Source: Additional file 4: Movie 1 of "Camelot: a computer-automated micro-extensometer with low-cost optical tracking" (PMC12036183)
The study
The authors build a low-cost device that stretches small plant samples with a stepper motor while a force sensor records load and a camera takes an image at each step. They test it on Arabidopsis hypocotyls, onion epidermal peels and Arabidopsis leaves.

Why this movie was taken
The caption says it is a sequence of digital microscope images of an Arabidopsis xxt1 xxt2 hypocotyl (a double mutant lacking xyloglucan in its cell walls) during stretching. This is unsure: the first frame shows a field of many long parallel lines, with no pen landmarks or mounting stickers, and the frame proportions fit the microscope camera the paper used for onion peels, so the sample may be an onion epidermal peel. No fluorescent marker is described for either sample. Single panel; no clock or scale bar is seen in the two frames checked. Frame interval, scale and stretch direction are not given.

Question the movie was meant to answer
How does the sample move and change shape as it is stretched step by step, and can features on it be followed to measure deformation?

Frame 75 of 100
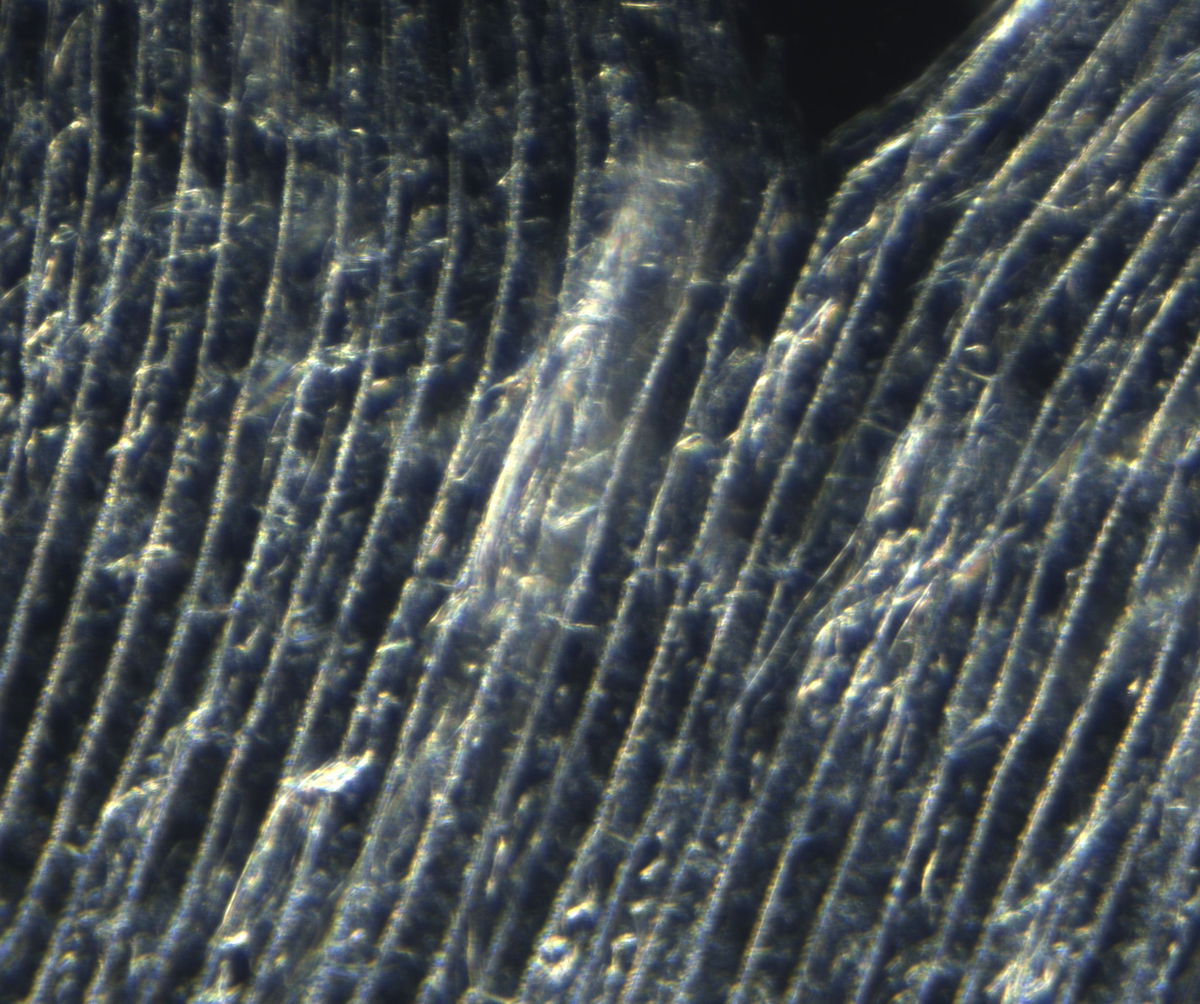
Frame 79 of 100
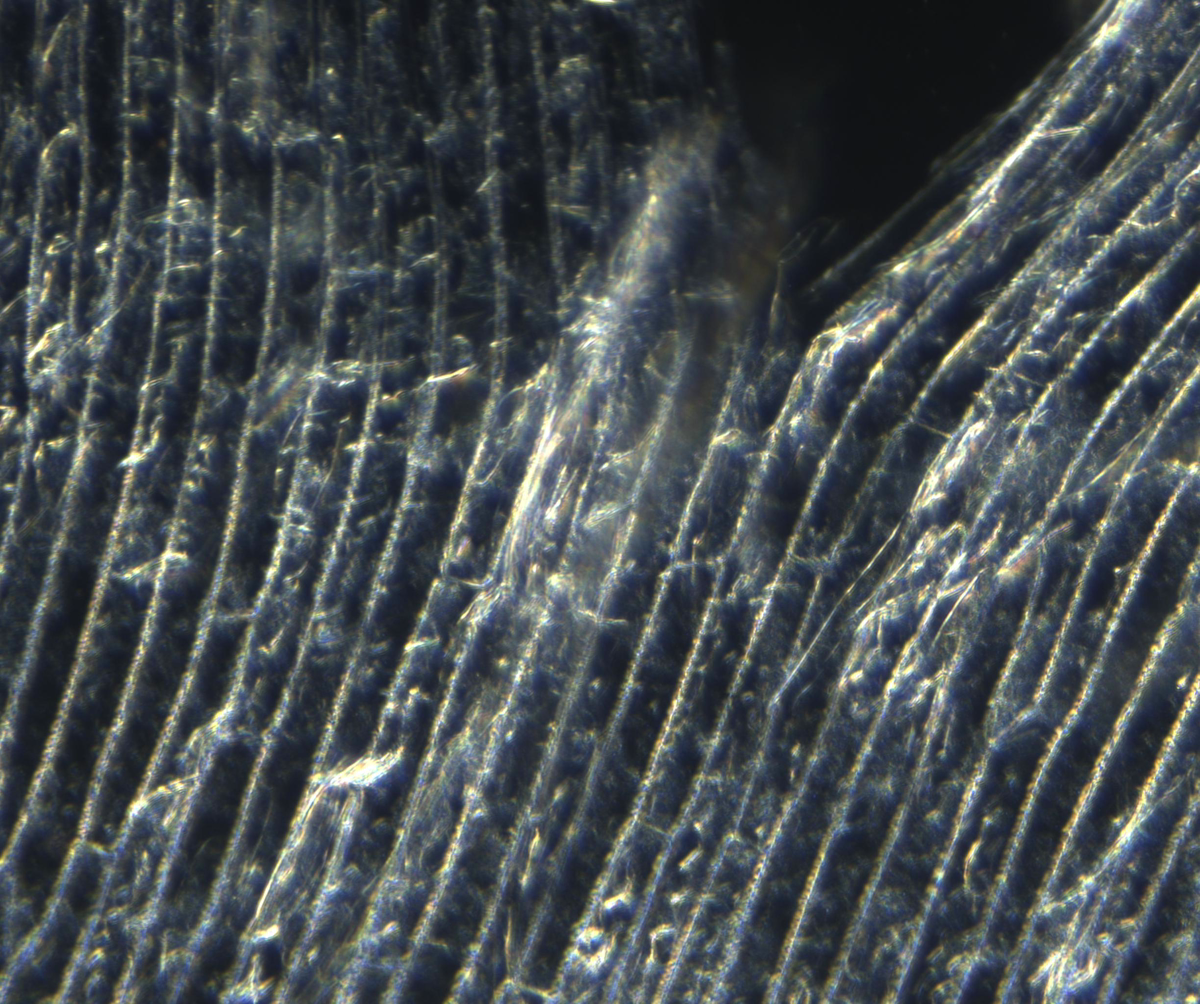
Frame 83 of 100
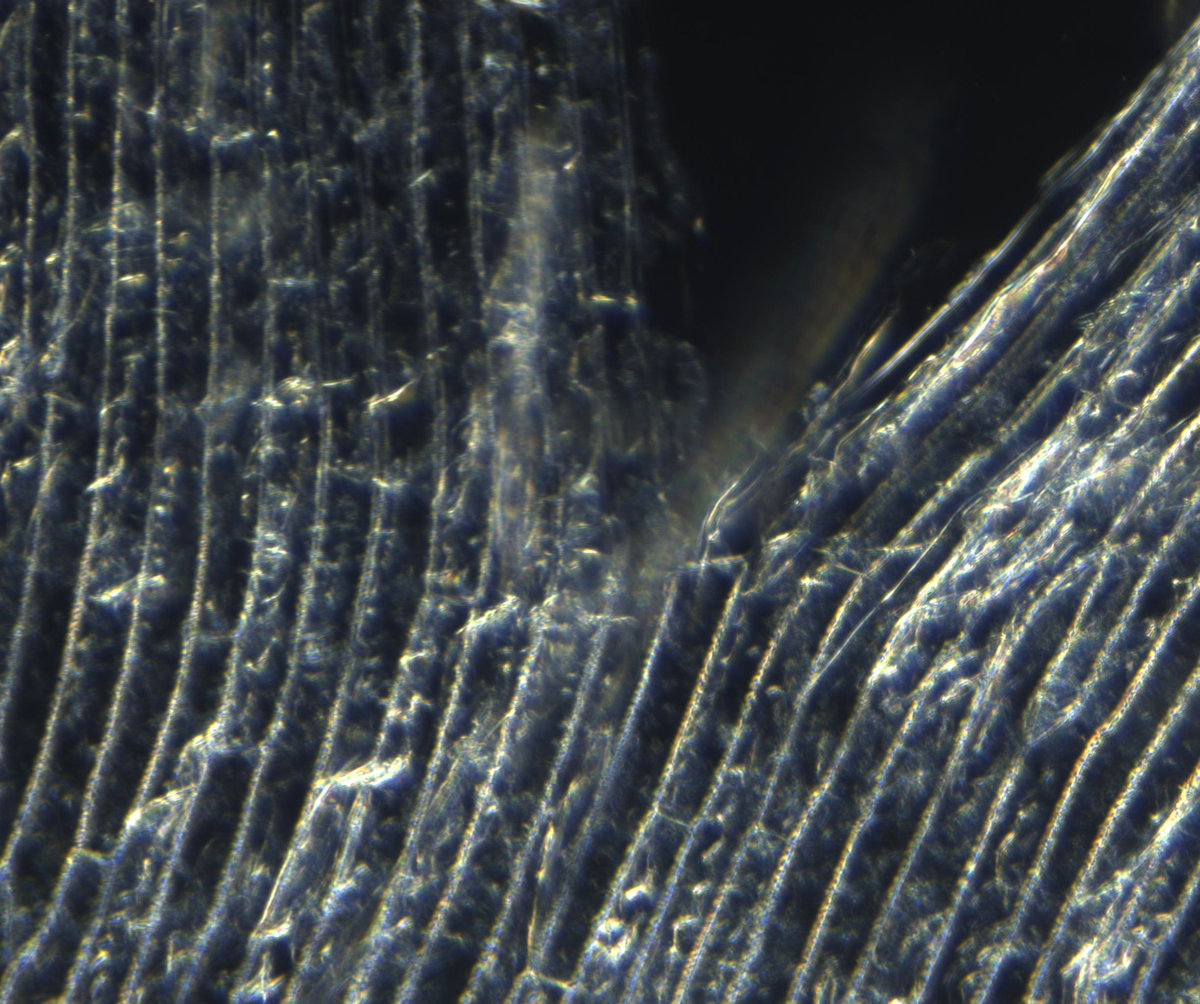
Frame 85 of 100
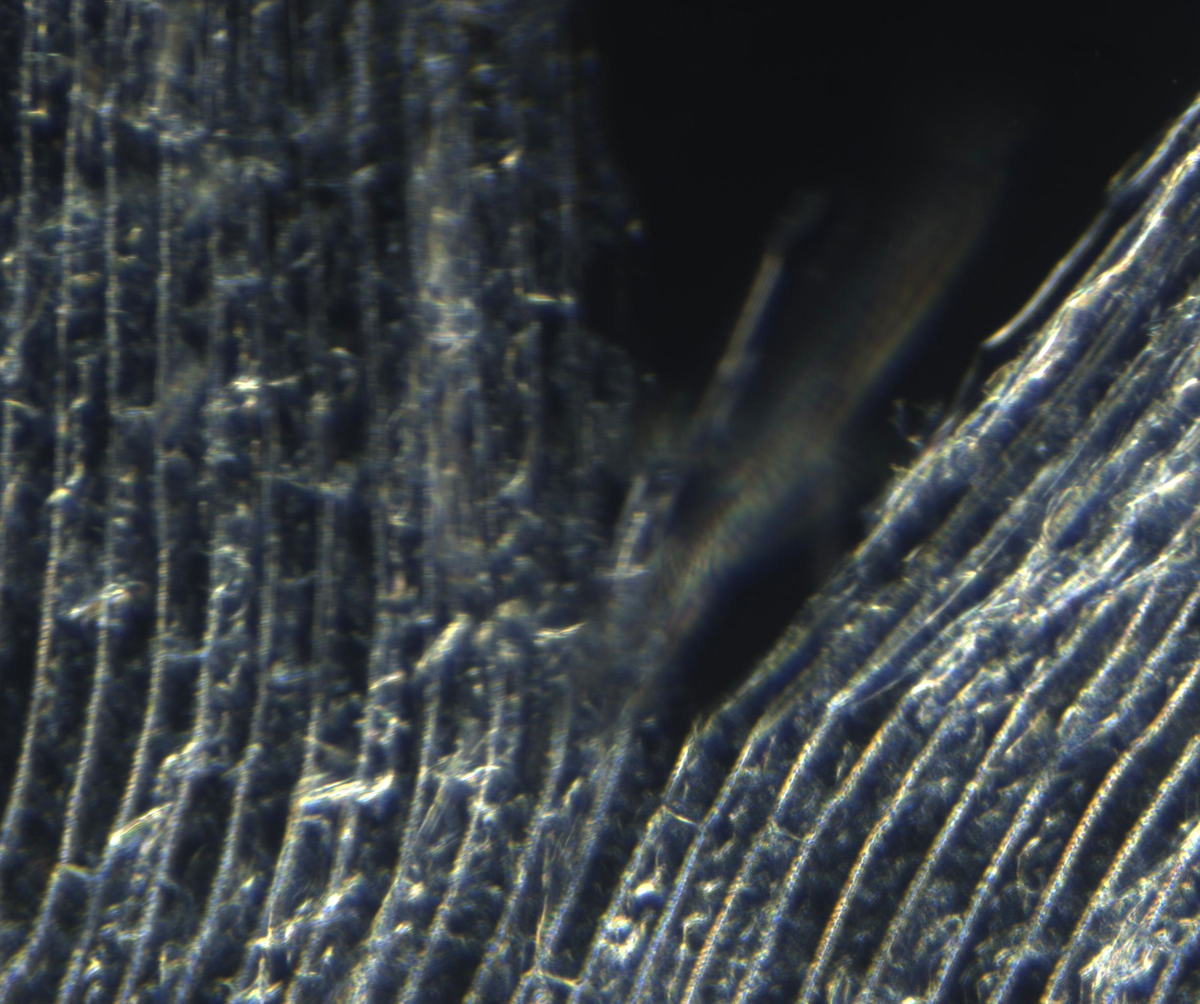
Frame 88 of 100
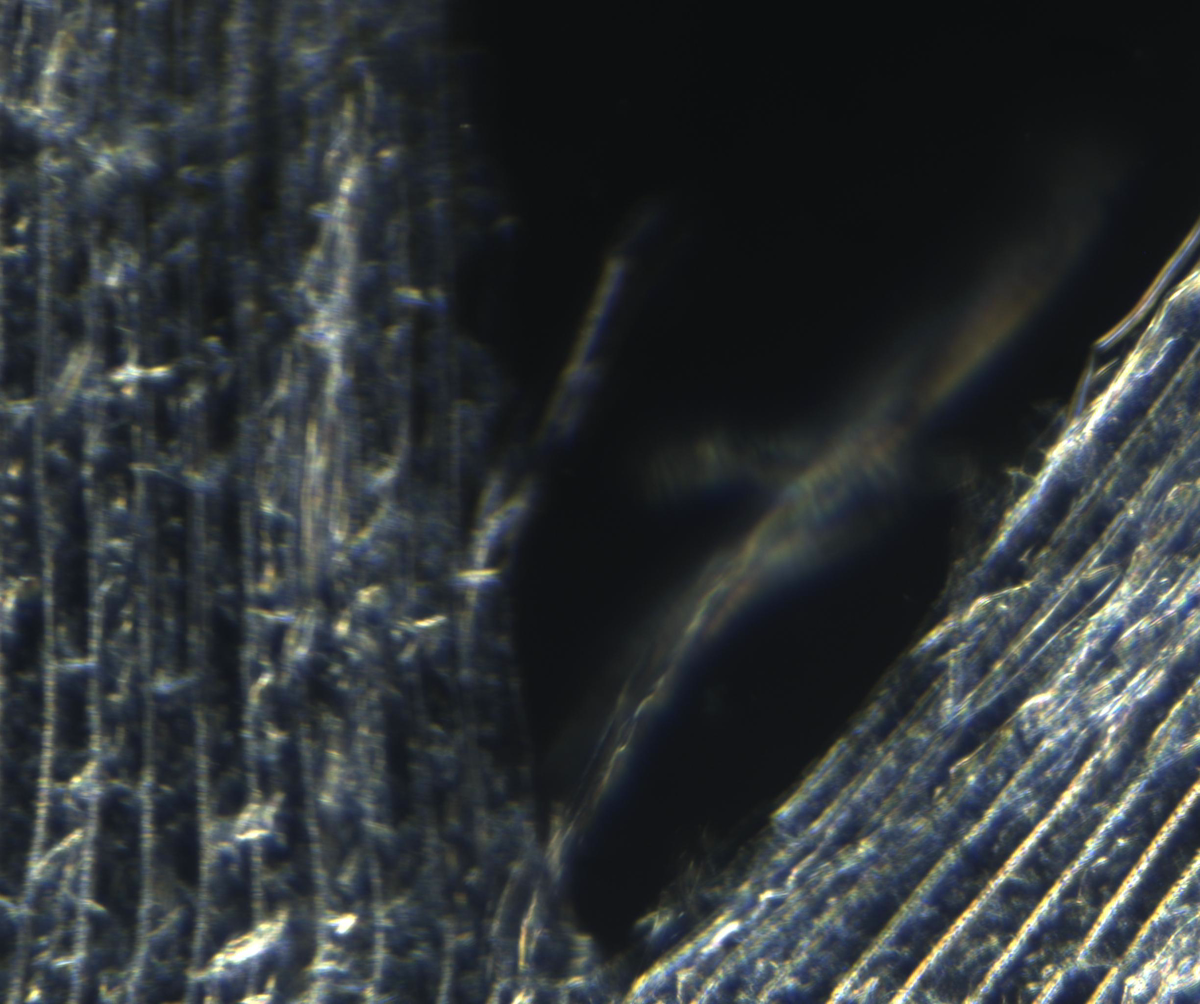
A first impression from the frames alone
The crack follows the files but appears to split a cell face rather than the junction between cells. Seen: the tip jumps along the files, sits at a short end wall at 83, and has passed it by 84-85. The side walls that flanked it then lie on opposite margins and a standing side wall has gone to the leading side. Established: load across files must cross both pectin-rich junctions and continuous outer wall, and loss of adhesion is often expected as the weak link. Inference: the continuous outer wall over a cell failed while the junctions held, perhaps because the thick wall at the junction is reinforced. The path may switch between the two modes.

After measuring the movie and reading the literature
Tear follows the edge of one cell border
In one tear in one stretched sheet of long plant cells (probably onion skin), the rip leaves a cell's two side walls on opposite pieces and runs close to one of them instead of down the middle, as already published for onion in 2023; which wall layer broke cannot be seen.

When a sheet of elongated epidermal cells is pulled across its files, a tear can unzip neighbouring cells at the pectin-rich middle lamella or rip the wall that covers them. The first reader thought this tear split a cell face and spared the junctions. The tests that would settle the wall layer (staining, electron microscopy, pectinase) cannot be run on this movie, and everything below rests on one file in one tear.

The sequence is real. At frame 83 a short end wall and the side walls of the file below it (L and R) are intact. By 84-85 the gap has passed: L and the end wall belong to the trailing piece, R to the leading piece. No copied frames fall in this stretch, though focus worsens.

The path is closer to a border than described. The file is about 60 px wide. The gap ends 11-17 px from the line traced as R in 11 of 12 samples of frames 85-86; the other is 33 px. These samples are not independent, and R was traced by hand past the tip. On the trailing piece, measurable only in frame 88, 38-55 px of the face stay with L. The lower values leave room for a path partly into the face. Further down, a second line one file width from L suggests that the tear then crossed R. That is one candidate event across a blurred step.

Evidence against this reading: R is dimmer beyond the tip, as half a wall would be. But the ranges overlap in frame 85, R broadens, and an intact neighbour dims too in frame 85, though not in 86. Splitting of the middle lamella is not excluded. Why the tear takes this path, including the proposed reinforced junction, is untested.

The source paper gives breaking forces but no tear path in its text, the figures viewed (2, 3, 4) or its supplements. Its caption calls this a hypocotyl, yet the view matches its onion peels. The other movie could not be opened, so repetition is not testable.

The behaviour is in print. A 2023 study reports that tears in onion and tomato epidermis cross cells or follow the inside edge of the border and only occasionally separate side walls, and that boiling or bleach shifts failure to the middle lamella. A review also cites onion wall strips that broke within the wall and not at the junction. Sweet cherry and qua1 mutants separate at junctions instead. Nothing is left as new beyond one more low-resolution example.

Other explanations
A. The junction split at the middle lamella, half a wall on each side (about 22%). For: the gap follows R and R's contrast is lower past the tip. Against: contrast ranges overlap, R broadens, intact W3 also dims in frame 85; no second line on the trailing edge at y890-920 of frame 88; only occasional in published onion tears. 
B. The cell face split well away from any border, as the finding says (about 15%). For: 38-41 px of face on the trailing side and one 33 px sample on the leading side; shreds left of R in 87. Against: 11 of 12 samples at 11-17 px. 
C. Projection or folding hides the real margins (about 8% as the whole account). For: blurred strands over the gap at 84-87; trailing margin not measurable there. Against: the leading margin is clear over about 90 px in frame 85.

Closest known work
Nearest: PMC10719271 (Cell geometry regulates tissue fracture, 2023), opened. In onion and tomato epidermis tears crossed cells or followed the inside edge of the border, and only occasionally entered between side walls; boiling or bleach shifted failure to the middle lamella. Same: along-file tear close to a border, and, if the tissue is onion, the same tissue. Different: electron microscopy and tear tests, not a stepwise dark-field series. Left as new: nothing beyond one more, lower-resolution example. 
PMC10095952, opened: cites Zamil 2014 (original not opened), in which onion wall strips broke within the wall and not at the junction. 
PMC6668808, opened: sweet cherry, the opposite outcome, mainly middle-lamella separation. 
PMC5963923, opened: qua1 mutants separate at junctions. 
PMC9145195, opened: onion peels stretched to rupture, no tear path in the passages read.

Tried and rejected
Brightness drop of R past the tip as a test for half a wall: undecided, because ranges overlap, R broadens, and intact W3 dims in one of two frames. A fixed darkness threshold to follow the tip: it finds the open gap, but haze from lifted strands hides the tip at 83 and lower in 84-86, and hides the trailing margin in 84-86. Earlier tip passages at 66-79 were viewed, not measured, so they add no count. Opening the second movie failed. Several literature searches missed the key paper until searched by title.

